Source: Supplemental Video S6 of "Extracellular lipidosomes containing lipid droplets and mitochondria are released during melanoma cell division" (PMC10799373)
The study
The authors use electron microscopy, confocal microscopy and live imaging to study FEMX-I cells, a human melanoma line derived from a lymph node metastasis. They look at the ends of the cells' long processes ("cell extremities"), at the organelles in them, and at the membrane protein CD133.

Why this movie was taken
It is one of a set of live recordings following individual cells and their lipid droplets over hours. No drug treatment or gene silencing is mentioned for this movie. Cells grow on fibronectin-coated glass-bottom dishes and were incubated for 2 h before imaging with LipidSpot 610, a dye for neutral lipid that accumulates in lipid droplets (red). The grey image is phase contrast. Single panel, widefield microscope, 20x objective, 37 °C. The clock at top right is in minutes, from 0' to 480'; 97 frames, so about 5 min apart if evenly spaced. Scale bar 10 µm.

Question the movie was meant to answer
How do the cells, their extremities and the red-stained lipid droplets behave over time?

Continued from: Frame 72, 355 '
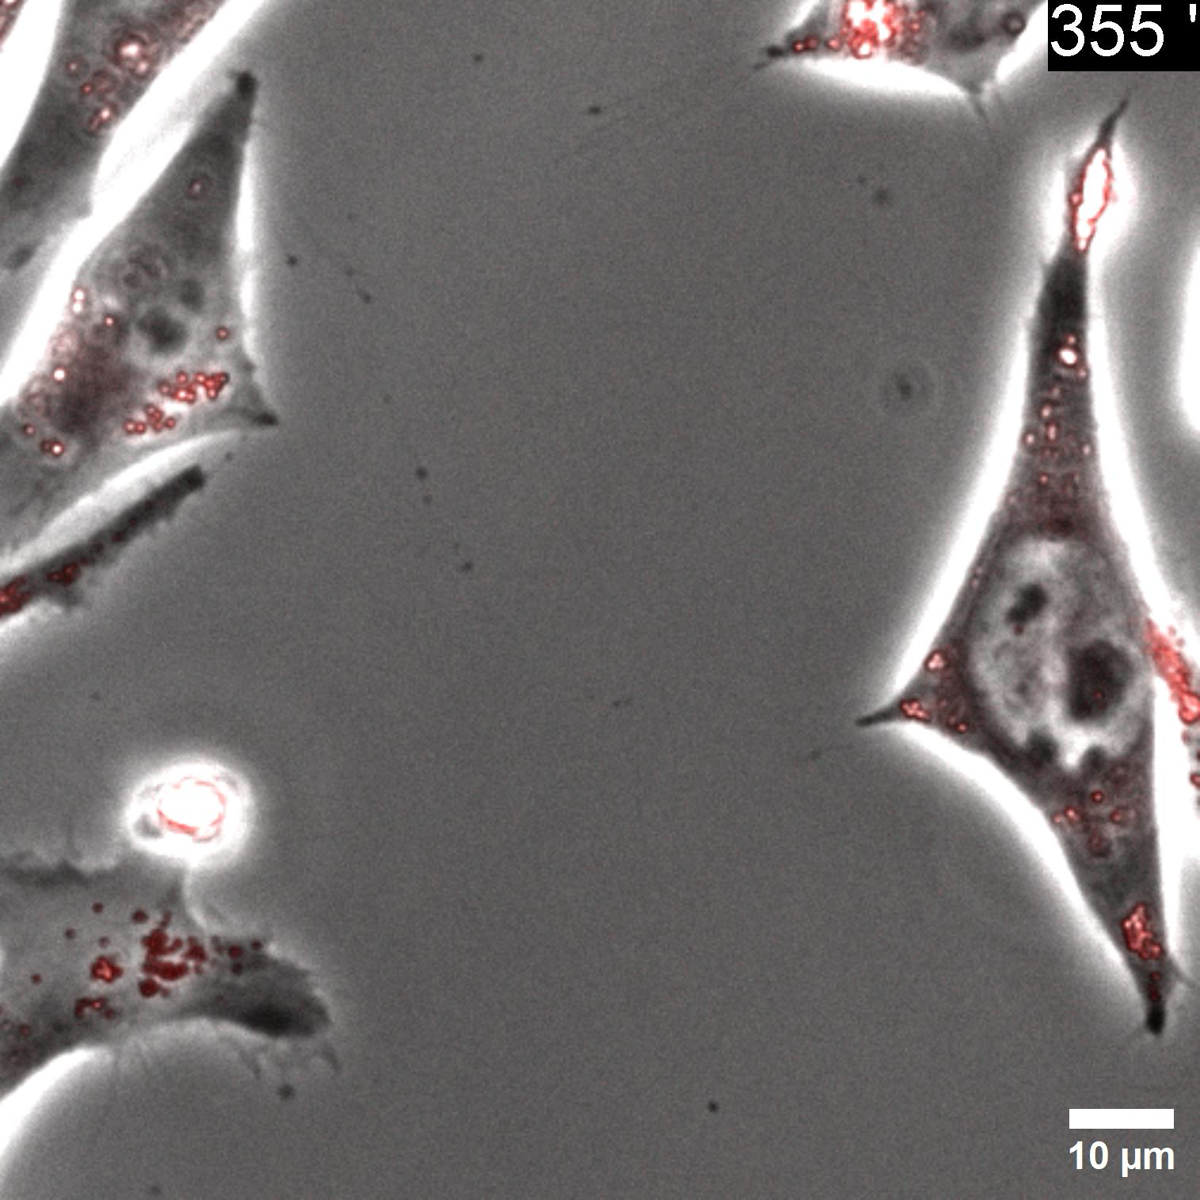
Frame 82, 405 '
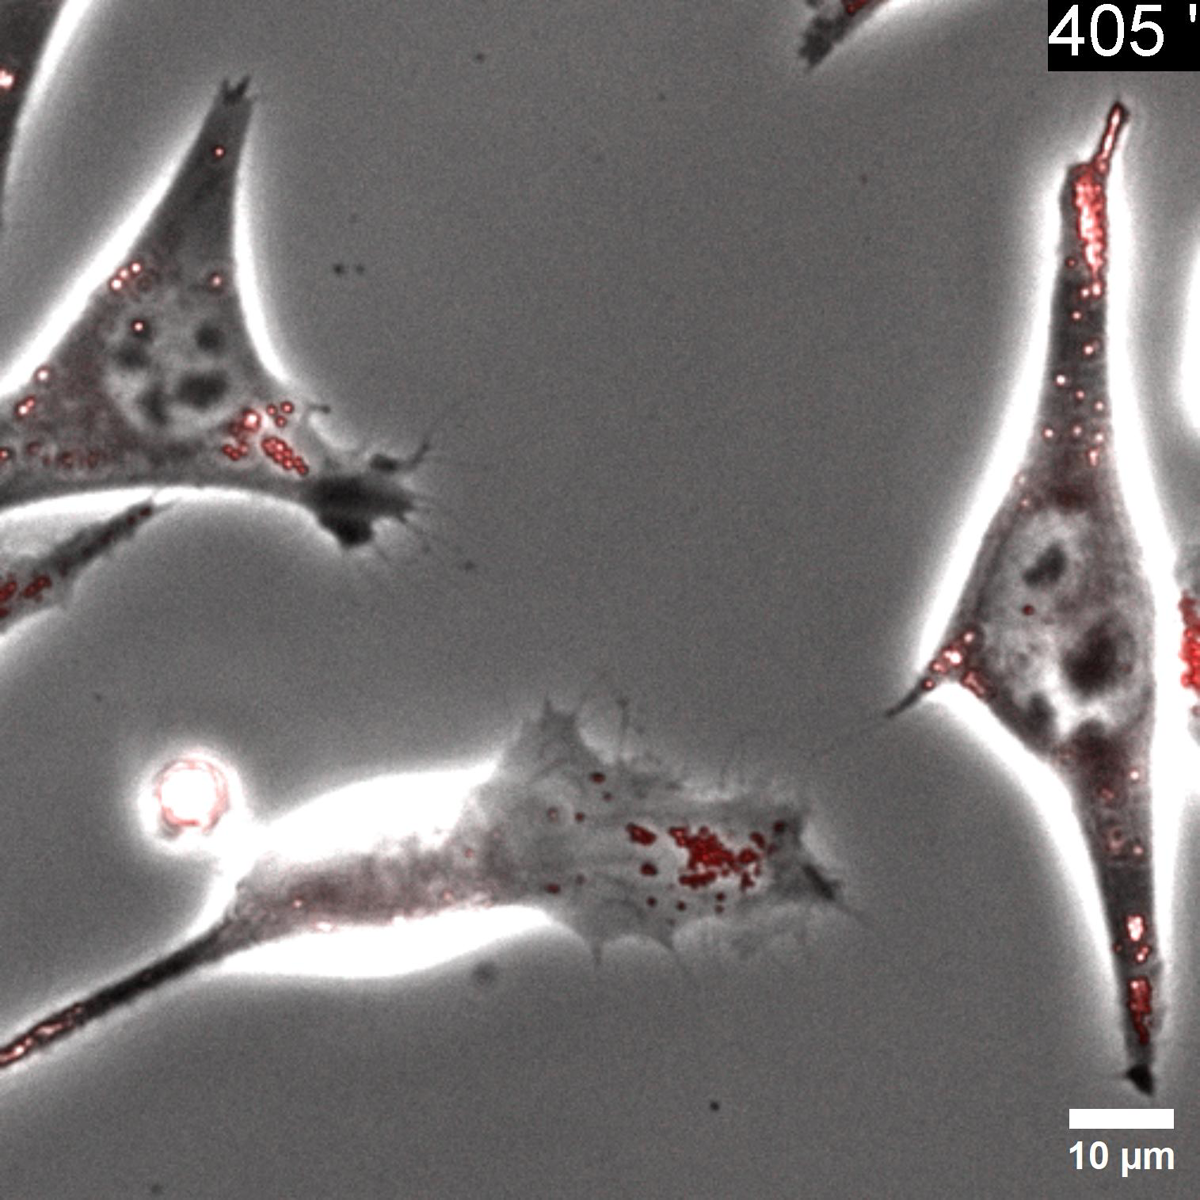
The cell beneath the stranded piece becomes clearly polarised and migrates, unlike neighbours whose extremities extend and collapse. Its front advances about 50 µm toward the central cell, mostly in two bursts, at 370'–375' and 385'–400'. In the first burst the front forks, visible by 375'. One branch keeps extending with droplets behind its tip, while the nearly droplet-free other branch stays anchored, narrows and is released by 395'. This suggests competition for traction and cytoplasm. The droplet cluster keeps pace with the front, and another pool lines the thin tail, so LipidSpot marks both poles. Actin-driven protrusion, with myosin contraction pulling the thick body along, fits best.

The passing cell does not take up the stranded piece, which keeps its LipidSpot signal and forms small bleb-like bulges, suggesting residual contractility.

The lower daughter extends a ruffled corner about 15 µm, its droplets trailing.

In the central cell, droplets fill the upper spike without net tip advance, again separating loading from extension. The lower tip advances about 6 µm and its clump follows, spreading into a file.

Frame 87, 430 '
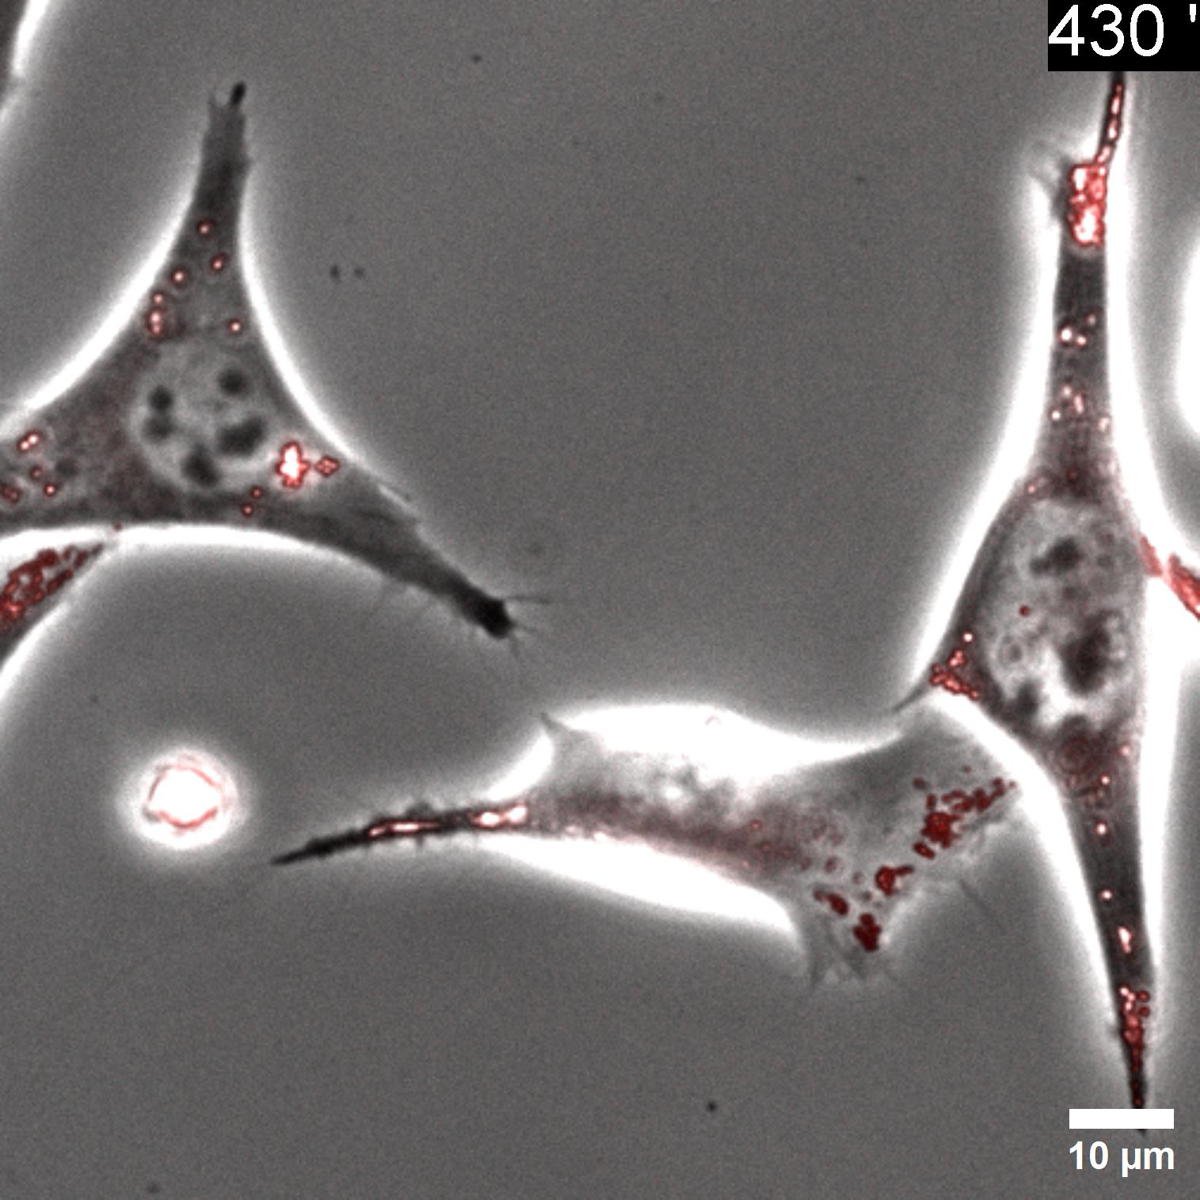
The migrating cell completes a cycle of rear release and front advance. Between 410' and 415' its tail recoils at least 29 µm into view, packing droplets into a rear bulb, while one front branch jumps about 11 µm toward the central cell. Which came first is unresolved; loss of rear adhesion with myosin contraction fits. The tail tip then drifts only about 4 µm while the body moves on, drawing out a new tail and stretching the bulb back into a file, so tail loading here looks largely passive. The front droplets spread between two branches into a band behind the edge, which meets the central cell without recoiling by 430'.

The lower daughter's ruffled corner narrows, then shoots out about 15 µm between 410' and 415' and stalls. Its nucleus follows by about 6 µm, but droplets stay beside it, so extension need not bring prompt loading.

The central cell keeps both terminal pools. A neighbour's droplet-rich process on its far flank, which had touched there at 355'–365' and drawn off, is back in contact from 415', so such contacts come and go without visible droplet transfer. The stranded piece remains round and is left behind.

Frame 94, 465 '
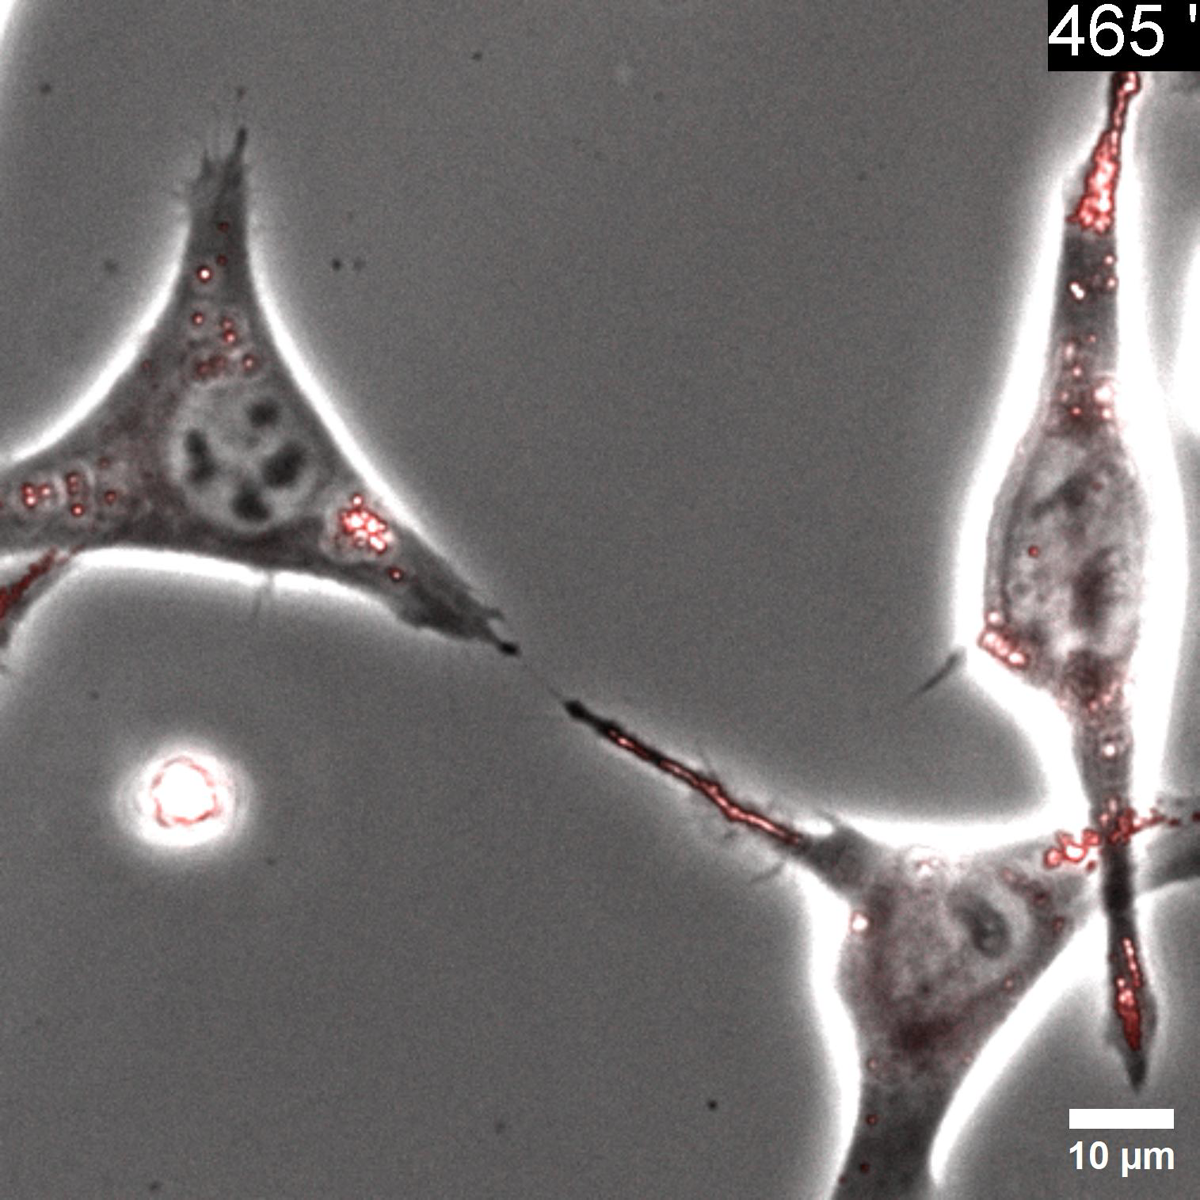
The migrating cell turns toward its lower front branch and switches its rear anchor. Its old tail recoils about 15 µm by 435', while a rear corner comes close to the lower daughter's tip and touches it by 440'. As the body moves away, the corner stretches into a process held at that contact, and the old tail collapses into it by 455', bringing its droplets. They form a file as the process thins, again suggesting passive loading. Contact breaks by 465', leaving a faint thread; no droplet transfer is evident.

The lower branch leaves the field with few droplets, while the main front pool stays beside the central cell, then strings across its lower extremity by 465'. The branch apparently guiding the body is therefore not the most droplet-rich. Crossing without visible retraction suggests passage over or under.

The central cell releases its side corner, abandoning a retraction fibre but keeping its droplets and both terminal pools. The lower daughter's droplet cluster moves about 9 µm toward its corner as its opposite tip shortens, but the nucleus travels about 5 µm the same way, so roughly half of this is carriage with the cell body. A few droplets run ahead by 460', and at 465' most are again in one cluster, so this pool is still exchanging members.

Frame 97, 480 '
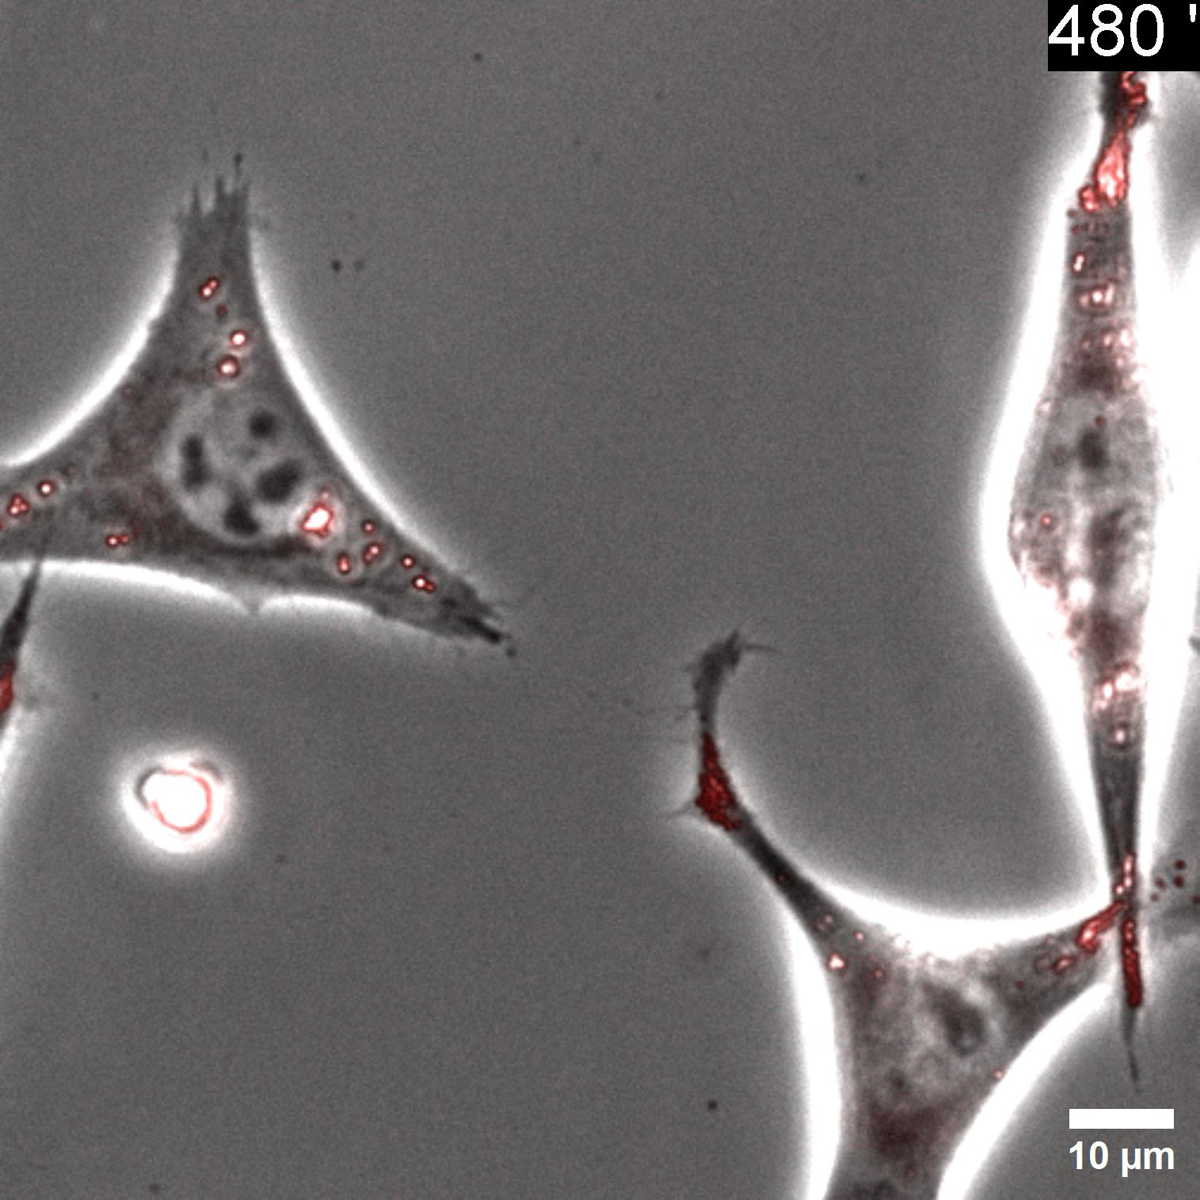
The migrating cell turns its trailing process back into a protruding end. By 470' the tail recoils about 13 µm from the lower daughter, forks and compresses its droplets. One prong then grows in a new direction, about 10 µm by 480', with a ruffled, droplet-free tip. The droplets wait at the elbow, so protrusion again comes first. The nucleus moves about 9 µm the other way, so tail and body pull against each other.

The lower daughter's droplet cluster splits: some move a few micrometres toward the nucleus while others spread toward a nearly stationary tip. Opposite movement within one extremity is hard to explain by bulk flow and favours microtubule motors here.

The central cell draws its released side corner smoothly into the body, becoming more clearly bipolar. Its lower end thins to a droplet-free thread as its droplets withdraw about 5 µm, yet both terminal pools last to the recording's end, despite continual exchange. The stranded piece still holds LipidSpot signal and bulges at its rim.

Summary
FEMX-I cells extend probably actin-driven extremities, grip fibronectin, and move or reshape as contraction pulls against those anchors. Lipid droplets, marked by LipidSpot, repeatedly gather just behind the tips. At 0' the central cell held several corners. Its left extremity tore between 65' and 70', leaving a droplet-filled piece. A faint thread, often traceable, joined the piece to the cell until 300' and was gone by 305'; the piece shortened, rounded and persisted to 480'. The cell re-spread by 95', loaded opposite upper and lower extremities by 170', and was clearly bipolar by 480'.

A neighbour rounded by 120' and divided by 150'–155'; its lower daughter spread at 295'–325' with scattered droplets and no dense terminal pool. The cell above lost long extremities at 300'–305' and 340'–350', probably through adhesion failure and recoil. From 355' another cell migrated about 50 µm toward the central cell, then released its tail at 410'–415' and turned its trailing process into a new protrusion by 480'. Extremities are therefore temporary, and their droplet pools form, empty and move with them.

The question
The movie answers this partly. It clearly shows droplets concentrating in extremities (0', 125', 255', 480') and usually entering after the tip protrudes (105'–110', 150'–155', 185'–200', 350'–355'). The thinnest leading edge often stays droplet-free. Loading is reversible: droplets withdrew at 80'–95' and 285'–290'. It also occurs without tip advance (around 355' and 405'). Pools mark both ends of bipolar cells, so they do not identify the front. It also shows that an extremity can be lost with its droplets when a cell moves.

The movie does not show what moves droplets or whether extremities need them. Individual droplets cannot be followed reliably at 5 min intervals, saturated phase light hides droplets in thick parts, and overlapping cells obscure ownership at 480'. Nothing was perturbed.

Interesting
1. The torn-off piece matches the extracellular lipidosomes described for these cells: large vesicles, 2–6 µm, that trap droplets when an extremity fails to retract fully at mitotic rounding, and that other cells can take up (PMC11776279). Here the parent cell was migrating rather than rounding for division, the piece was larger (about 8 µm once round), and it stayed tethered for some 230 min. It still showed LipidSpot signal and bulged about 410 min after the tear, and a passing cell did not take it up. Persistence is certain; viability and lack of a nucleus are only probable, and the amount of lipid kept is unknown. DNA, membrane-potential and ATP reporters, with lipolysis inhibition, would test whether stored lipid sustains it.

2. Droplets in one extremity moved in opposite directions at 465'–480', whereas elsewhere they shifted together as processes shortened. Droplets carry both kinds of microtubule motor in other cells (PMC4976208), so motors and cytoplasmic flow may both position them. Confidence is moderate to low, since single droplets cannot be matched between frames. Second-scale tracking with labelled microtubules and inert tracer particles, plus nocodazole or blebbistatin, would separate these.

3. The lower daughter still lacked a dense terminal pool at 480', over five hours after division. Division may reset droplet polarity, or this daughter may have inherited or consumed more or less lipid than its sister. Confidence is low, from one cell. Confocal droplet counts in many sister pairs, followed through re-spreading, would distinguish these.

